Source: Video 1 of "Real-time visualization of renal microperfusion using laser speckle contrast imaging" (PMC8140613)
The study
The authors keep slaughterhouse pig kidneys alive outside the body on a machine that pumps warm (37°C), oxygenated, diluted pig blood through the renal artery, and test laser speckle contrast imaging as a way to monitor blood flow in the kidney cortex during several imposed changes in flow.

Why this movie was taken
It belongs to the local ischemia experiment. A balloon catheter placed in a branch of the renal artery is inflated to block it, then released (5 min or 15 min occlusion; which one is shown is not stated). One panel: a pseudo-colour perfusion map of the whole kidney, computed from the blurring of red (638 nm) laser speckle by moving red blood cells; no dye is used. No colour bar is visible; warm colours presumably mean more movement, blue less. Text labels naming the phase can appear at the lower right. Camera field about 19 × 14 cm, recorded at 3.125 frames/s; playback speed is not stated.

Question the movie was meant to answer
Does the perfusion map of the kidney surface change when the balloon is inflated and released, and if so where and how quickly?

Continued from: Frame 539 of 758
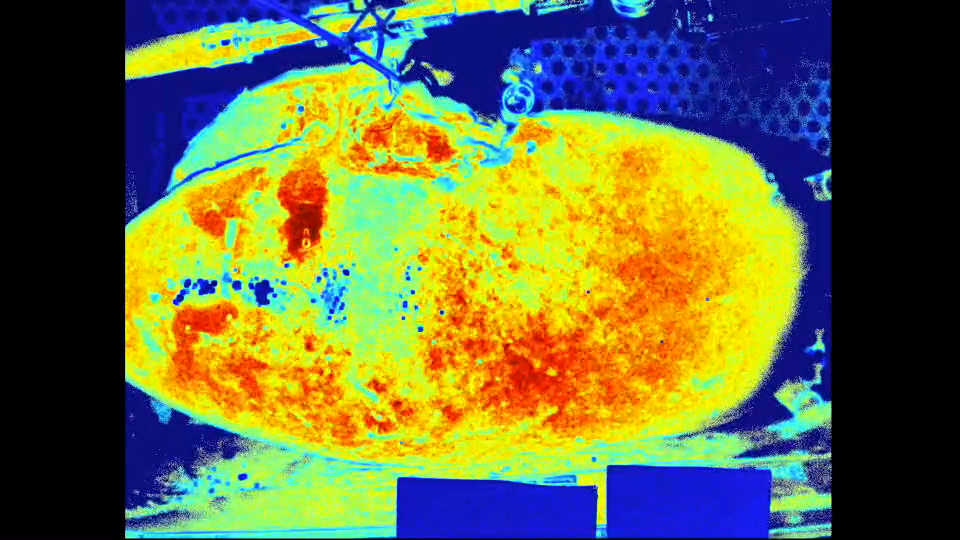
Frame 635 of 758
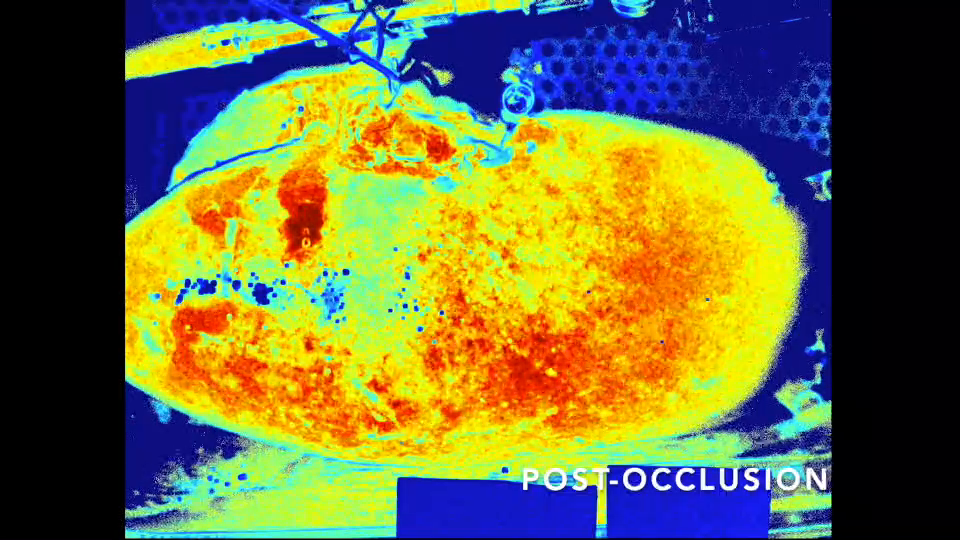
The reopened territory approaches a steady post-occlusion state, and the "POST-OCCLUSION" label marks the last phase. Red-cell motion rebounds by frame 547 to its level before the fall at 539, and the never-occluded half rebounds with it, so that fall was a brief shared dip rather than recovering tone. After it, the core, the cortex beside the watershed and the convex focus keep drifting down very slowly, and by 635 they lie close to their own baseline. Arteriolar tone and driving pressure have probably come nearly into balance, with most of the hyperemia over.

The pole regains its baseline outline, which suggests that blood and fluid volume, as well as flow, have recovered in the tissue.

The pattern closely resembles baseline, and no patch stays silent, so this movie shows no lasting no-reflow in the surface cortex. The convex focus exceeds the strip across the watershed as it did before the occlusion, so that difference does not show residual dilation. Tubule injury and deeper medullary flow remain untested.

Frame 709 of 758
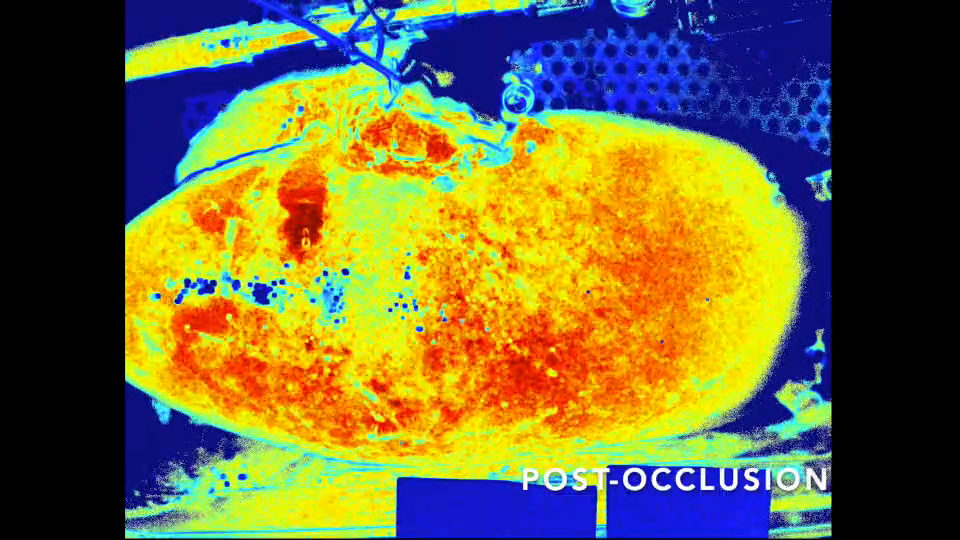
The reopened territory holds its post-occlusion steady state: through frame 697 red-cell motion mostly fluctuates, with a last small drift to baseline level, and the convex focus, polar patch and weaker hilar mottling keep their places. Continued arteriolar constriction or delayed capillary plugging should have pushed this territory below its baseline relative to its neighbour, and neither appears. That strengthens the case that the hyperemia is over and the surface microcirculation remains open.

By frame 709 the signal rises everywhere: in the reopened half, the perfused strip across the watershed, the never-occluded cortex and the pale tissue beside the hilum. The moist, non-perfused surroundings below the kidney rise too. The strip gains more than the reopened cortex, so this is not renewed dilation of one branch. The same kind of shared rise came just before the reopening, so handling of the catheter or tubing, blurring the speckle by bulk motion, is the likeliest cause, though a small increase in pump flow could contribute.

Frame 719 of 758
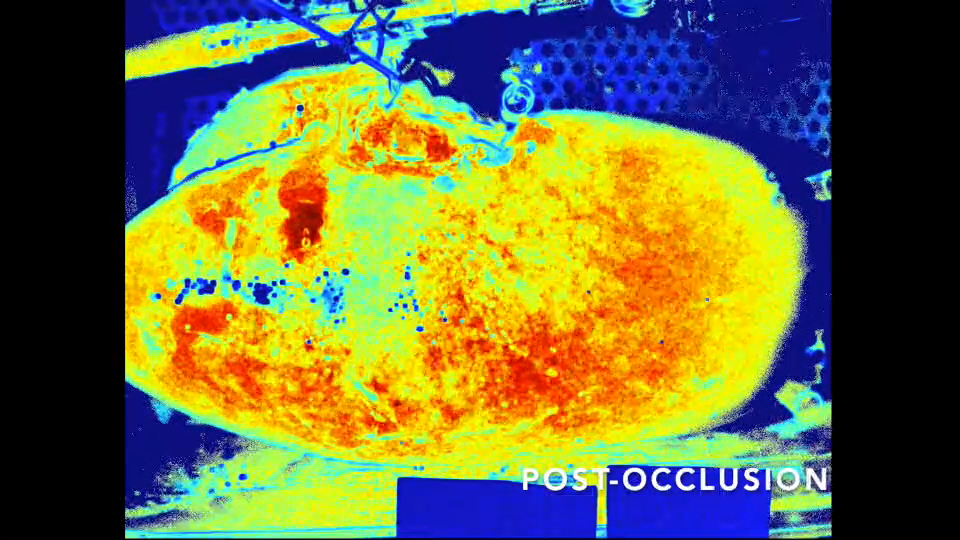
The reopened territory keeps its post-occlusion steady state, and the general rise reported at frame 709 now looks like a passing disturbance rather than a change in renal flow. Signal peaks at frames 711-713, then returns by 717 to its earlier level in the reopened half, the never-occluded cortex and the perfused strip, and falls back in the non-perfused surroundings too. Over the same frames the hilar tissue brightens and the outer edge of the pale tissue beside it blurs, then both recover without any lasting displacement. Handling, or a knock to the tubing or support, probably shook the preparation, because bulk motion blurs speckle just as moving red cells do. This makes the pump-flow increase I allowed for less likely, though a brief pressure pulse cannot be excluded.

Afterward the convex focus, polar patch and weaker hilar mottling remain in place, and no bounded territory goes silent, so the branch is still open and its surface microcirculation stays perfused.

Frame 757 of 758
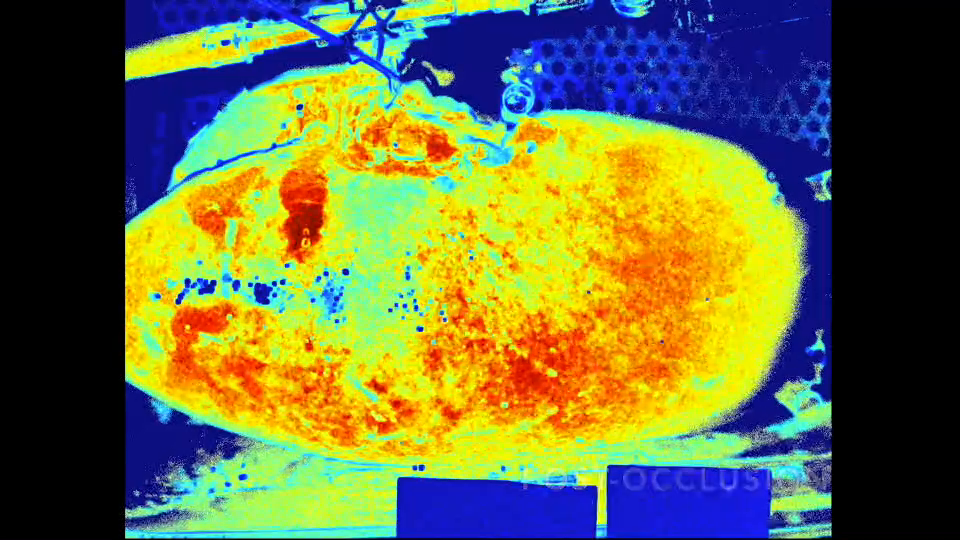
The reopened territory ends the movie in its post-occlusion steady state. From frame 719 to 757 red-cell motion only flickers: the convex focus, the polar patch and the weaker hilar mottling keep their places, as do the perfused strip and the never-occluded patches. The disturbance seen around frames 709-716 does not return and leaves no lasting change in any region, which supports reading it as movement of the preparation rather than altered renal flow.

Over the whole movie, the surface map follows one arterial branch: a bounded loss with a decelerating tail, an abrupt refill of the whole territory at once, an overshoot, then a settling toward baseline. That sequence fits end-artery supply followed by reactive hyperemia as arterioles lose and regain tone. True durations remain unknown without the playback speed, and restored surface flow does not show whether tubules or medulla escaped injury.

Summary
Warm diluted blood reaches the cortex through branching renal arteries that act as end arteries, so each branch supplies a bounded territory. Times are frame numbers: 758 frames at 3.125 per second would last about 4 minutes, less than either stated occlusion, so the movie is probably sped up or cut.

At baseline (1-71), the whole surface was perfused. Red-cell motion then fell in one territory: about three quarters of the core's loss came by 79, the rest slowly until about 151. The polar cortex regained a little by 247; a later small rise near 310-343 was shared with the perfused half. Motion returned across the territory at 451-457, peaked around 463-467, lost most of its excess by about 501 and lay close to baseline from about 635. This probably reflects pressure run-off, reopening, then reactive hyperemia as relaxed arterioles regained tone.

The kidney also emptied and refilled: the rim of the ischemic pole drew inward by about 2.4 mm, then returned to its baseline outline after release. Brief shared rises near 451-453 and 709-713, also seen outside the kidney, are probably handling.

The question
The movie answers "whether" and "where" clearly and "how quickly" only partly. During balloon inflation, perfusion signal falls across the half with the fully visible pole, while cortex across a sharp, fixed border stays perfused (frames 79-449; frame 151 shows it best). After release, the whole territory rises almost together, without a front crossing from its neighbour (453-457), and returns close to baseline (compare 1 with 635 and 757).

The steep loss (71-79) and the refill (449-457) each take about 8 movie frames. About 380 frames separate them, so if playback is uniform and uncut, each step lasts roughly 6 s for a 5 min occlusion or 19 s for 15 min. That assumption is untested. Signal remaining during occlusion could be residual flow or background, so the map shows severe hypoperfusion, not zero flow.

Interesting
1. Flow and volume recover at different speeds. At 457 red-cell motion in the core already exceeds baseline, but the pole has regained only about a third of its lost outline; it is nearly full by about 520. High confidence in the movement, since the background stays still; moderate that it reflects blood and fluid refilling. Record kidney weight and venous and urine outflow alongside the map.

2. Ischemia is deepest beside the watershed, while the pole keeps more signal and gains slightly by 247. In the same study's oxygen-injection movie, where nearly the whole cortical surface loses signal, the polar rim also stays higher than the core, so much of the gradient is probably optical. The later polar gain rises above the level there and needs another cause: a leak, capsular inputs or optical drift. Strip the capsule, and inject microspheres during occlusion.

3. The territory overshoots, most in the core, and this excess subsides soonest; the convex focus was already strong at baseline. The perfused neighbour shows no sustained gain during occlusion or loss after release. Moderate confidence in hyperemia, low in the mechanism; vary occlusion time, and block adenosine receptors or nitric oxide synthesis.

